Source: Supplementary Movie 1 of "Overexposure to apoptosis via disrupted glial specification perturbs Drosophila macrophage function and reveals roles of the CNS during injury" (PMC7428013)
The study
The authors work with living Drosophila embryos and ask how the load of dying (apoptotic) cells affects macrophages. Glia of the ventral nerve cord also clear dying cells, so they use mutants in repo, a transcription factor gene needed for glial specification and not expressed by macrophages. They examine macrophage dispersal, migration and behaviour after injury.

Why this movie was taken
It compares macrophages after a laser wound to the epithelium in a control embryo (left) and a repo03702 mutant embryo (right). Both are at stage 15, wounded on the ventral midline and seen from the ventral side by spinning disk microscopy. Macrophages carry GFP (green, cell body; vacuoles appear as dark areas lacking GFP) and red stinger (magenta, nuclear marker), both driven by srp-GAL4. The printed clock runs from 0 to 58 min, about 2 min per frame. The asterisk at 0 min probably marks the wound site; the caption does not explain it. Scale bar 20 µm.

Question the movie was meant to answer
How do macrophages behave after a laser wound in control and repo mutant embryos, and does this differ between the two?

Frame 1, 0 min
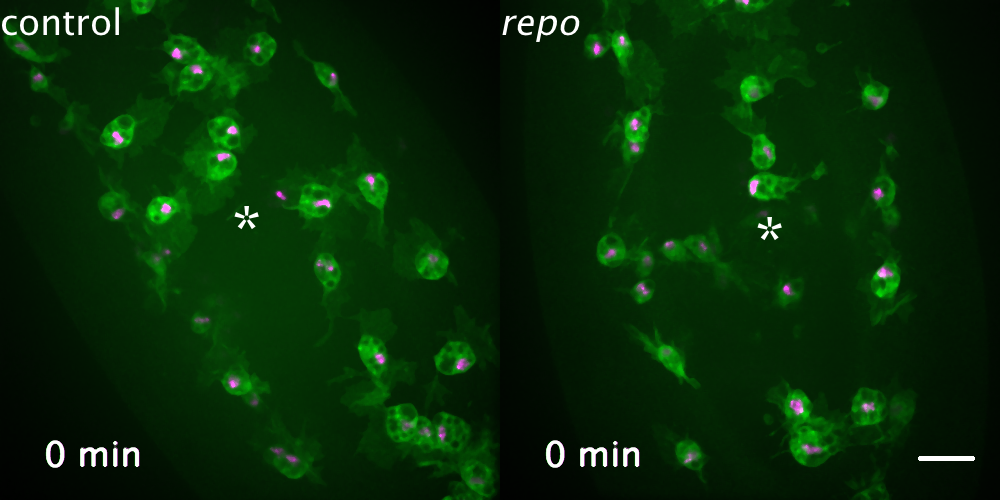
Macrophages (plasmatocytes) patrol the thin space between the ventral epithelium and the nerve cord in these two stage 15 embryos. They are known to spread from the head along the ventral midline and then sideways, crawling on actin-rich lamellae and engulfing apoptotic cells as they go. Glia normally share that clearance. Losing Repo impairs glial specification, so the mutant's macrophages probably face more uncleared corpses. The wound sets up a competition: in earlier work, hydrogen peroxide from damaged epithelium helped draw macrophages in, while apoptotic cells could divert them. The test is whether corpse load weakens that recruitment.

At 0 min no massed response is visible. Macrophages remain scattered in both embryos, leaving the tissue around the presumed wound largely empty, although one mutant macrophage already sits beside it. Without a pre-wound frame, I cannot tell whether the laser removed any cells there. Many control macrophages hold several GFP-free vacuoles, probably phagosomes with engulfed corpses, which seem to press their nuclei into odd shapes, while broad, faint lamellae spread from the cell bodies. Mutant macrophages also contain vacuoles, so one frame does not establish a difference in load. Near the control wound, a nuclear-marker fragment lacks an obvious cell body; it may be macrophage debris.

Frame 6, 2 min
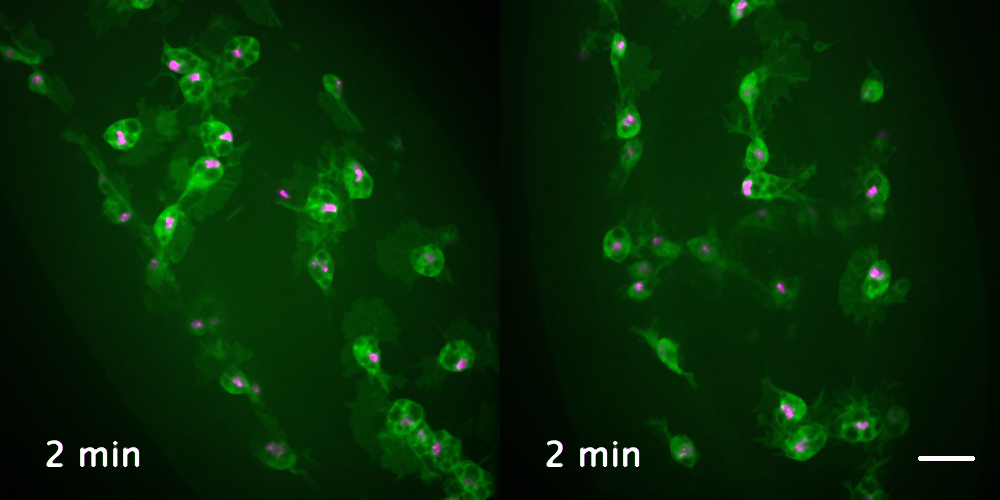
Macrophages in both embryos are still remodelling their protrusions more than migrating, and neither wound has drawn a massed response by 2 min. Most cell bodies shift by less than a cell diameter, so it is too early to compare recruitment.

In the control, the two macrophages on one flank of the wound change most. One stretches a tapered process to its neighbour, while the neighbour advances along that flank; both keep lamellae on their wound-facing side. Across the gap, another macrophage pulls in its trailing extension and edges inward. This could be early polarization towards a wound cue, but ordinary patrolling would look similar. The nuclear-marker fragment stays beside a thin macrophage process, without visible uptake.

In the mutant, the macrophage already beside the wound holds its place, and one lateral cell spreads a broad lamella. These cells can therefore still build protrusions without Repo, as expected if the gene is not expressed in macrophages. Vacuoles persist in both embryos, so corpse-filled cells remain dynamic.

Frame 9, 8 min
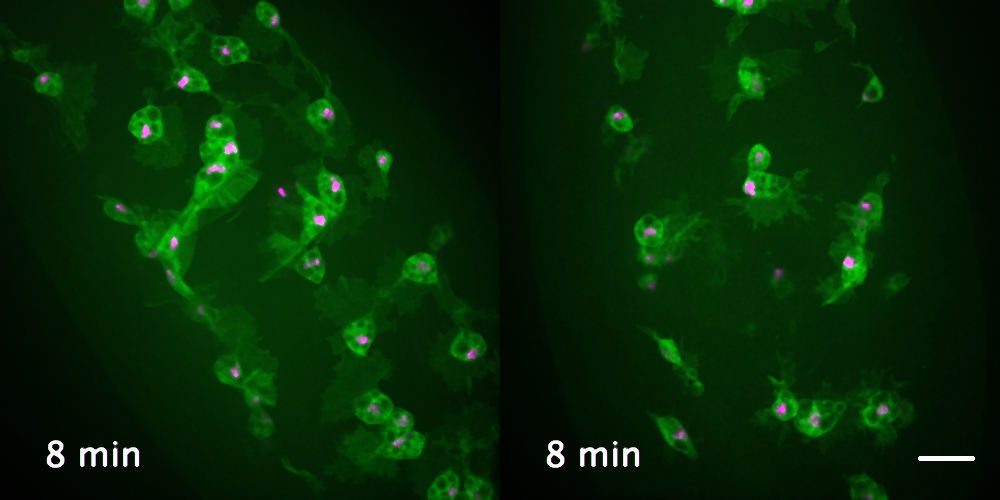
Control macrophages are now polarizing and probably being recruited, mostly by extending protrusions ahead of their cell bodies. On one flank, a macrophage crawls about 20 µm to join its neighbours, fastest before 4 min and slower once it meets them, while the cell below spreads a ribbed lamella towards the wound. On the opposite flank, a spear-like process reaches inward while its nucleus barely advances. Actin probably drives the lamella, and microtubules may stiffen the spear; GFP cannot show either. Another macrophage nearby also moves in, yet the wound centre stays open. This strengthens the case for a directional cue over ordinary patrolling.

Mutant macrophages polarize too: the cell above the wound swings from a sideways process to a fan facing it, and one lateral cell on each side crawls about 10–13 µm inward. Sensing therefore appears at least partly intact. Meanwhile cells are lost from view near this wound. A flank macrophage that had bridged beneath it with a thin process at 2 min fades by 8 min, its neighbour dims into the flank cluster, and two fainter nuclei vanish. They may be sinking out of the imaged layer or be damaged; brighter nuclei hold steady, so bleaching is unlikely. About eleven nuclei lay within 50 µm of each wound mark at 0 min, so the mutant did not start sparser. Vacuole-filled control cells still respond, so carrying corpses does not by itself prevent polarization.

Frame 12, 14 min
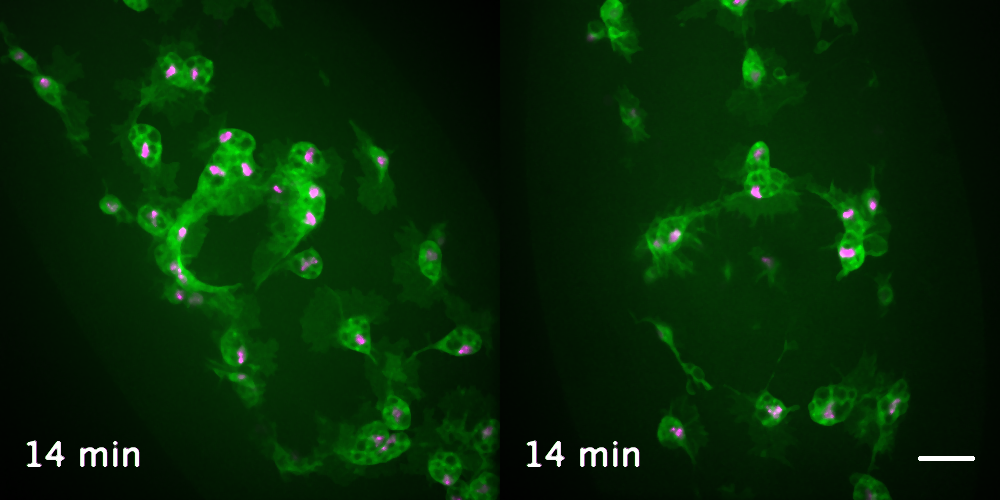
Control macrophages are now converging on the wound and enclosing it, confirming recruitment on the flanks. One macrophage travels about 15 µm to join two neighbours, mostly after 10 min, and the group spreads a broad lamella inward. Opposite them, vacuole-filled cells shift toward the wound and fill the space above it, while a lower cell sweeps a curved process around the far side. The open centre, about 25 µm across, now has a smooth, bright margin. Macrophages may be following the wound edge or debris, or holding these arms under actomyosin tension; without an epithelial marker, I cannot tell. The nuclear-marker fragment now lies among lamellae, still without clear uptake.

Mutant macrophages also respond: one lateral cell advances about 9 µm inward, a third nucleus comes into view in the opposite cluster at 12 min, and by 14 min fine processes nearly link both flanks to the cell above. A small, dim macrophage beneath the wound also edges about 6 µm toward it, bringing its approach since 0 min to roughly 13 µm. Recruitment is therefore retained, but by fewer, sparser cells. Because starting numbers near the two wounds were similar, the gap more likely reflects cells lost from view early on or weaker attraction than a poorer initial supply.

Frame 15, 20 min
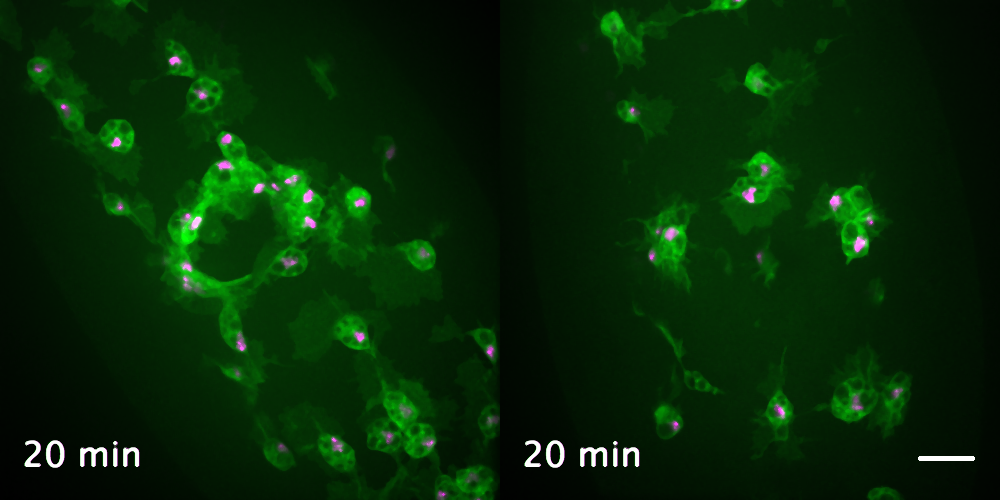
Control macrophages now complete their ring around the wound. The curved process from one flank meets a process from the vacuole-filled cell opposite by 18–20 min, while the two flank groups join above. Recruitment continues behind them: one macrophage reaches the ring by 16 min, and another crawls about 17 µm inward, mostly after 16 min, spreading a ragged lamella. One cell instead moves away, so not every macrophage responds. The cell bodies stay spread around the margin, but faint lamellae creep inward and narrow the clear centre from about 25 to 20 µm. Cells are thus probably gathering along a boundary, such as the wound edge or debris, while probing the space inside. The nuclear-marker fragment sits where the groups meet, but uptake remains unproven.

In the mutant, the fine links to the upper pair have gone by 18 min. The clusters largely hold their positions, leaving over 50 µm between flanks, though the upper pair keeps a wound-facing lamella. One flank gains a third nucleus, which brightens from 18 to 20 min, probably as a cell rises back into focus rather than crawls in. About nine macrophages now face this wound, so polarity persists with little accumulation. Weaker cues, weaker sensing or corpse-related distraction could each explain this.

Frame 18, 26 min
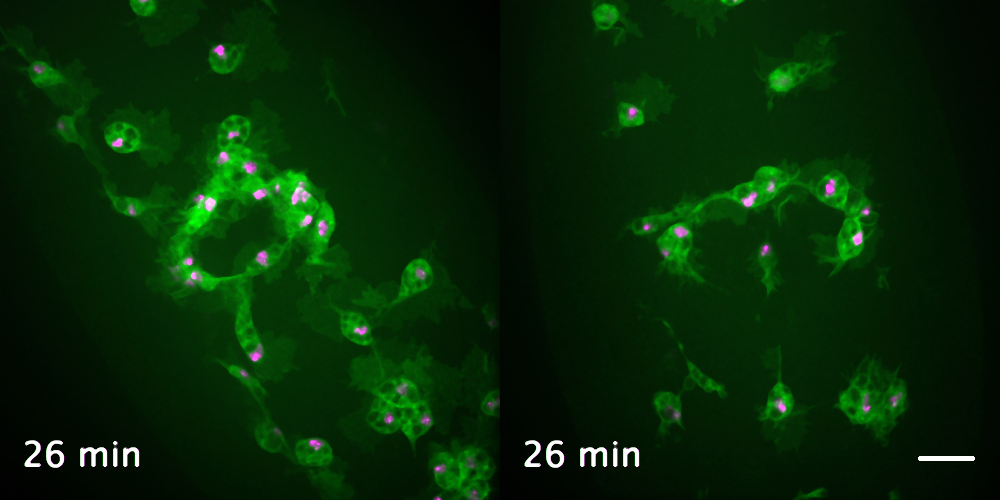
Control macrophages are still being recruited, now thickening a ring that has already closed. A vacuole-filled cell crawls about 17 µm to the ring's upper edge, mostly after 22 min, so a heavy phagosome load does not stop migration. Another reaches one flank by 24 min, then elongates along the ring's outer side. The opening narrows slightly into an oval as an existing ring cell shifts about 9 µm inward. This weakens my view that the margin was fixed; macrophages crowding inward or the wound itself shrinking could explain it. Beneath, one cell's nucleus shifts away while its long process stays on the ring, and farther clusters remain put, so the attraction looks local or selective.

Mutant macrophages regain contact: one flank sends a band to the upper pair while a cell opposite edges over, forming an arc by 24 min. The loss of links at 18 min was therefore a pause, not the end of the response. The arc forms by rearrangement, with no clear newcomers, and stays open below, where nearby cells barely approach. Sparse supply or weaker attraction both remain possible.

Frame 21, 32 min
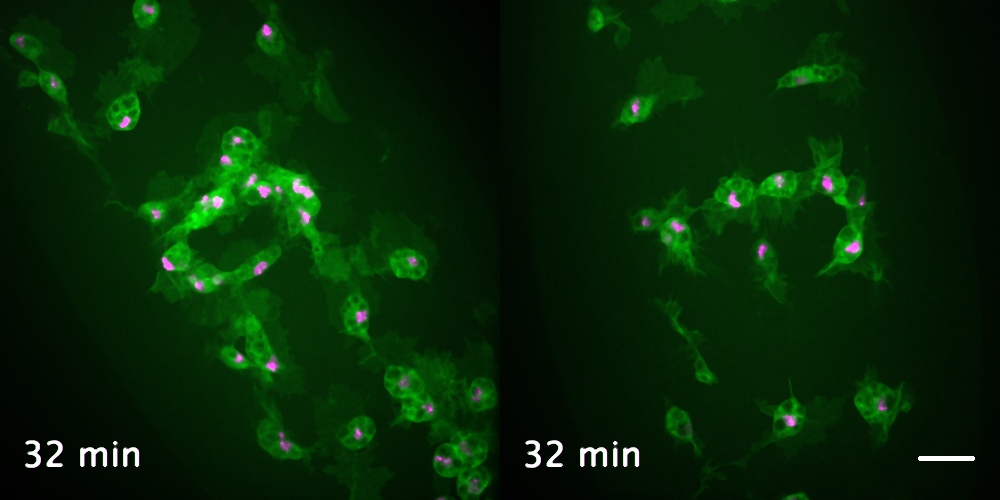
Control macrophages are now rearranging around the wound more than accumulating. The opening flattens to roughly 15 µm across its short axis, which a contracting epithelial hole or inward-spreading macrophages could each produce. The ring meanwhile loosens: two lower flank cells shift outward, and the lower cell's contact with the opposite flank thins. One newcomer still crawls about 9 µm to the outer edge, while a vacuole-filled cell fans a broad lamella toward the wound before its body advances about 5 µm. By 32 min that lamella meets one spread outward from the ring, so contact between macrophages may now steer them alongside the wound cue. The cell I described as anchored by a long process now looks to be pulling back, its process reduced to a faint lamella. One cell leaves a distant cluster without approaching.

Mutant macrophages keep their arc without clear recruits. The upper pair spaces out from about 9 to 17 µm, stretching the same few cells along the margin, and the lower side stays open. Those cells remain responsive, so the shortfall is in arrivals, whether from scarcity or weak attraction.

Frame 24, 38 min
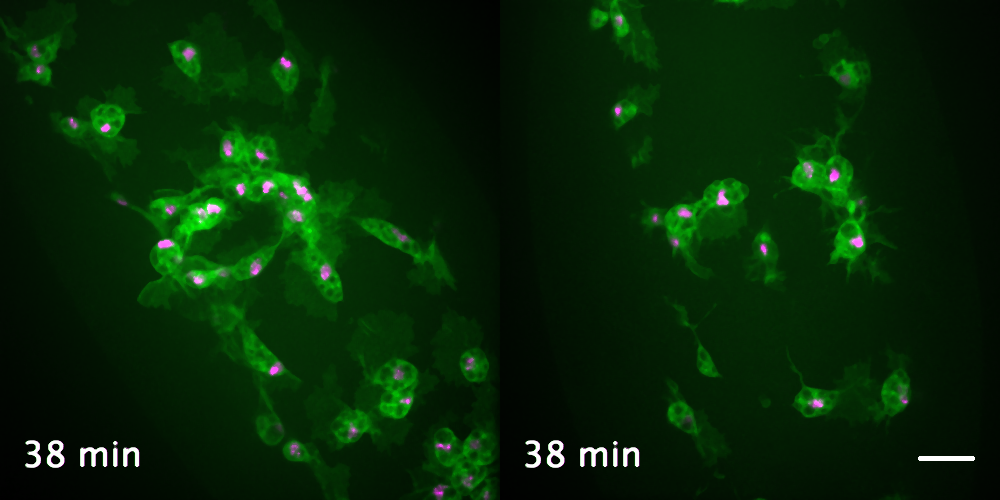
Control macrophages are still being recruited, so what I called more rearranging than accumulating at 32 min was only a lull. A vacuole-filled cell on one flank first bridges to the ring with a process, then crawls about 20 µm along it, fastest after 34 min. A neighbour advances about 9 µm, then stalls and stretches into a spindle as its front meets ring lamellae, its rear perhaps slow to detach. A macrophage farther above also approaches by nearly 20 µm, suggesting the cue still reaches new cells, though wandering could do this. The opening narrows no further, and a thin process restores the lower contact, which argues against steady contraction.

Mutant macrophages lose their arc between 34 and 36 min: the middle cell shifts about 10 µm to join the opposite cluster, leaving a gap. Its former partner still fans a lamella towards the wound. No clear recruit arrives; an upper lateral cell moves sideways and lower cells barely approach. Sparse contacts probably make the arc unstable, but weaker attraction remains possible.

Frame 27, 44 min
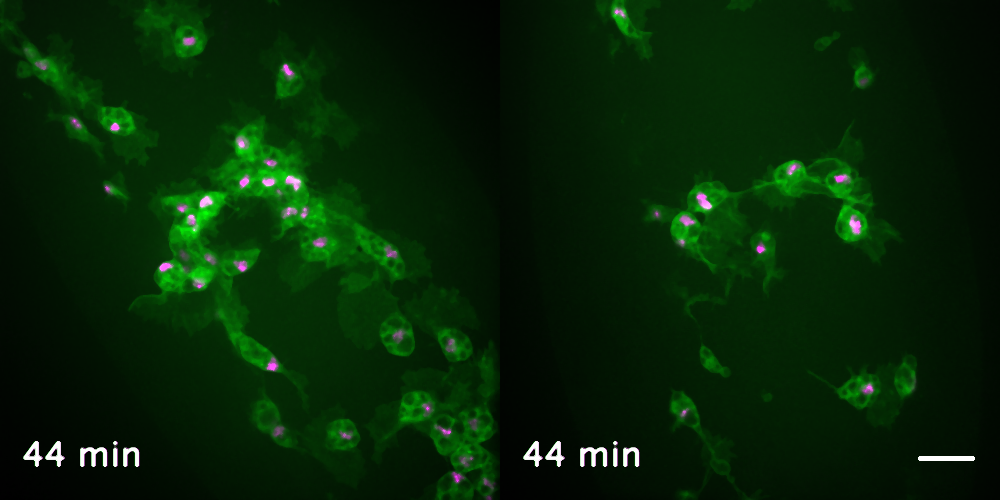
Control macrophages keep arriving while the closed ring itself breaks. From one lateral cluster, a vacuole-filled cell advances about 13 µm, fastest at 40–42 min, behind a broad wound-facing lamella, and a neighbour follows by about 9 µm. Its former partner crawls about 7 µm away once their contact parts, possibly contact repulsion, known in these cells (PMC4398973). The stalled spindle sheds its trailing lamella by 42 min and joins the ring, supporting slow rear detachment. The lower bridge then gives way at 40–42 min: one cell pulls back into the opposite cluster while another moves up about 10 µm. The ring is therefore a changeable set of contacts, not a sealed barrier.

Mutant macrophages rebuild their arc by 44 min, as the middle cell that had crossed to one cluster swings about 8 µm back after 42 min and a thin process joins it to the other. One small nucleus at the outer flank fades almost to background by 42 min, so a cell probably leaves focus there. Below, a cell travels about 19 µm sideways, fastest before 40 min, so motility is intact but not wound-directed there. An upper lateral cell also disappears, probably leaving the focal plane. Still no clear recruit arrives, suggesting scarcity or weak attraction rather than inability to crawl.

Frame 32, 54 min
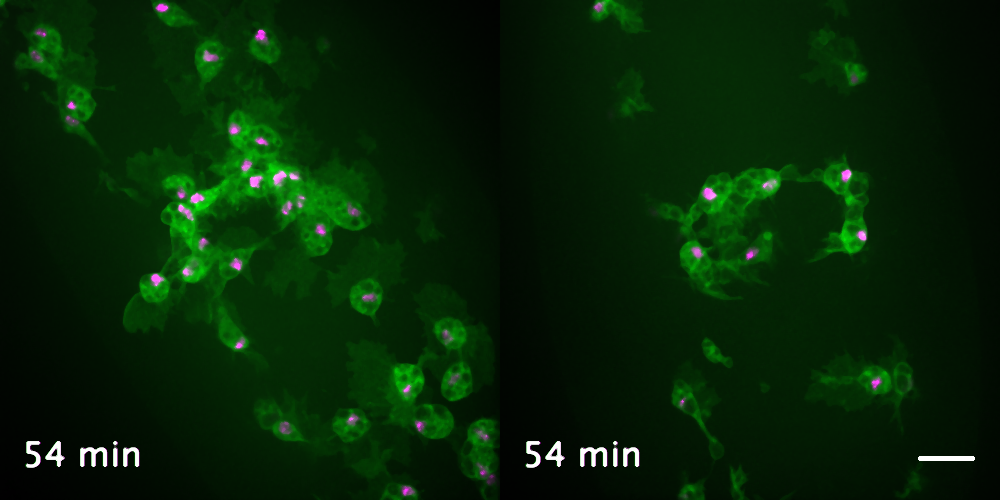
Control macrophages are now tightening their contacts with the wound while the pool behind keeps supplying it. The elongated cell on the ring's outer side draws in its tail and shifts steadily inward by about 20 µm. A vacuole-filled neighbour advances about 18 µm, fastest as its lamella touches a ring process at 46 min and slower afterwards, so contact with other macrophages may help set its pace. The lower group spreads out and several of its cells move up. A thin process spans the broken lower contact by 50 min, resealing the ring. Recruitment remains selective: one macrophage above the wound crawls about 16 µm away, mostly after 50 min.

Mutant macrophages hold their arc but redistribute along it. The middle cell finishes crossing the gap, crawling another 11–12 µm by 50 min to rejoin its earlier neighbour and drawing out a thin link behind it. One flank cell slides about 11 µm down and joins an inner cell, while the opposite cell sends a process inward by 54 min, so enclosure begins from below. My view that sparse contacts make the arc unstable therefore weakens. The cluster also shrinks: the outermost flank cell dims and another flank nucleus fades by 50 min, leaving about six clear nuclei. They may be sinking out of focus, dying or detaching. With no clear recruit, fewer cells are spreading further, so poor retention joins scarcity and weak attraction as a possible cause.

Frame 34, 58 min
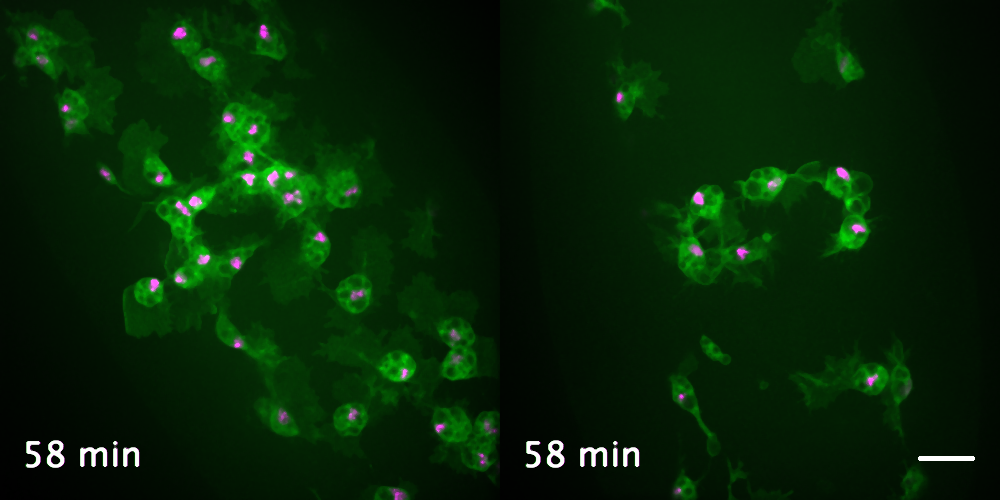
Control macrophages are now exchanging places at the wound: one detaches from the ring's flank and crawls about 9 µm outward, behind a lamella facing away, so the cue does not hold every cell. Supply continues, as a cell above travels about 10 µm toward the wound and two vacuole-filled cells below edge in by 4–6 µm. The thin lower contact parts again by 58 min, so resealing was temporary. A thin cell's nucleus appears beside the ring, probably by entering focus.

Mutant macrophages lose contact on their upper flank at 56–58 min, although the link across the gap persists. Both lower processes shorten, so the enclosure from below I described has not progressed. A lateral cell's nucleus comes into view above, but it barely approaches.

By the end, about 17 control macrophages lie within 50 µm of the original wound mark, against six in the mutant. Each embryo began with about eleven, so control cells accumulated while mutant cells dwindled. Mutant cells therefore respond but do not build up, and those near the wound have thinned from about nine at 38 min. Weaker attraction, poorer retention, corpse-related distraction and cells leaving the imaged layer all remain possible.

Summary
Macrophages in both embryos sense the wound, polarise lamellae toward it and crawl in, but only the control cells accumulate. In the control, the cells mainly extend processes at first (2–8 min), then converge by 14 min and close a ring by 18–20 min. The clear centre narrows from about 25 µm at 14 min to about 15 µm by 32 min without filling. Recruitment continues in bursts to 58 min, while individual cells swap places or leave. The ring breaks at 40–42 min, reseals by 50 min and parts again by 58 min, so it is a shifting set of contacts. In the mutant, lateral cells move in by 14 min while dimmer cells near the wound fade from view. An arc forms by 24 min, fails at 34–36 min when its middle cell crosses to one side, and is rebuilt by 44 min when that cell swings back. The cells at this wound number about nine from 20 to 38 min and six by 54 min. Hydrogen peroxide is a known early cue (PMC3629559), but no wound signal, corpse or epithelial marker is visible here, so what guides the cells and sets the margin remains inferred.

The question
Partly answered. Macrophages respond in both embryos, but the outcome differs. Within 50 µm of the wound mark, each embryo starts with about eleven macrophages; by 58 min the control has about 17 and the mutant six. The 14, 26 and 58 min frames show this best. Local starting supply therefore does not explain the difference; weaker sustained recruitment, poorer retention or loss from the imaged layer are more likely. Another movie of this study shows the epithelium of a repo embryo flashing calcium on wounding, as the control does and with slower decay, so this early wound signal need not be missing. In embryos lacking the clearance receptor Simu, excess apoptotic cells impaired macrophage recruitment, and loss of Simu itself also reduced retention at wounds (PMC6516643). With one embryo each here, and wound size and focus uncontrolled, neither the effect of genotype nor its cause, including corpse load, is established.

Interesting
1. Visible mutant nuclei fall from about 22 to 16–17 within 10 min and to 10–12 by the end, while control nuclei rise slightly from about 30 to 34. Remaining mutant nuclei stay bright, so bleaching is unlikely. Mutant macrophages may leave the plane, disperse or die. I am fairly sure of the trend, not of its cause. Deeper stacks, a death reporter and unwounded mutants would test it.

2. Vacuole-filled control macrophages still crawl about 13–20 µm to the wound. Phagosome load may need to pass a threshold, or corpses outside the cell may matter more as competing cues; in earlier work, induced apoptosis impaired wound recruitment without raising vacuole number (PMC6516643). The movement is clear; the explanation is a guess. Correlating vacuole volume with speed and directionality, with corpses labelled, would test it.

3. Control macrophages leave the wound centre largely open, yet one small mutant cell crawls about 13 µm inward by 14 min and stays inside the arc until a flank cell joins it near 50 min. The centre may lack a surface to crawl on, or the cue may peak at the wound edge; in other work, laser wounds are ringed by dying cells that macrophages struggle to engulf (PMC11392819). Confidence is low, because depth is unknown. Imaging macrophages with epithelial, matrix and cell-death markers in 3D would help.

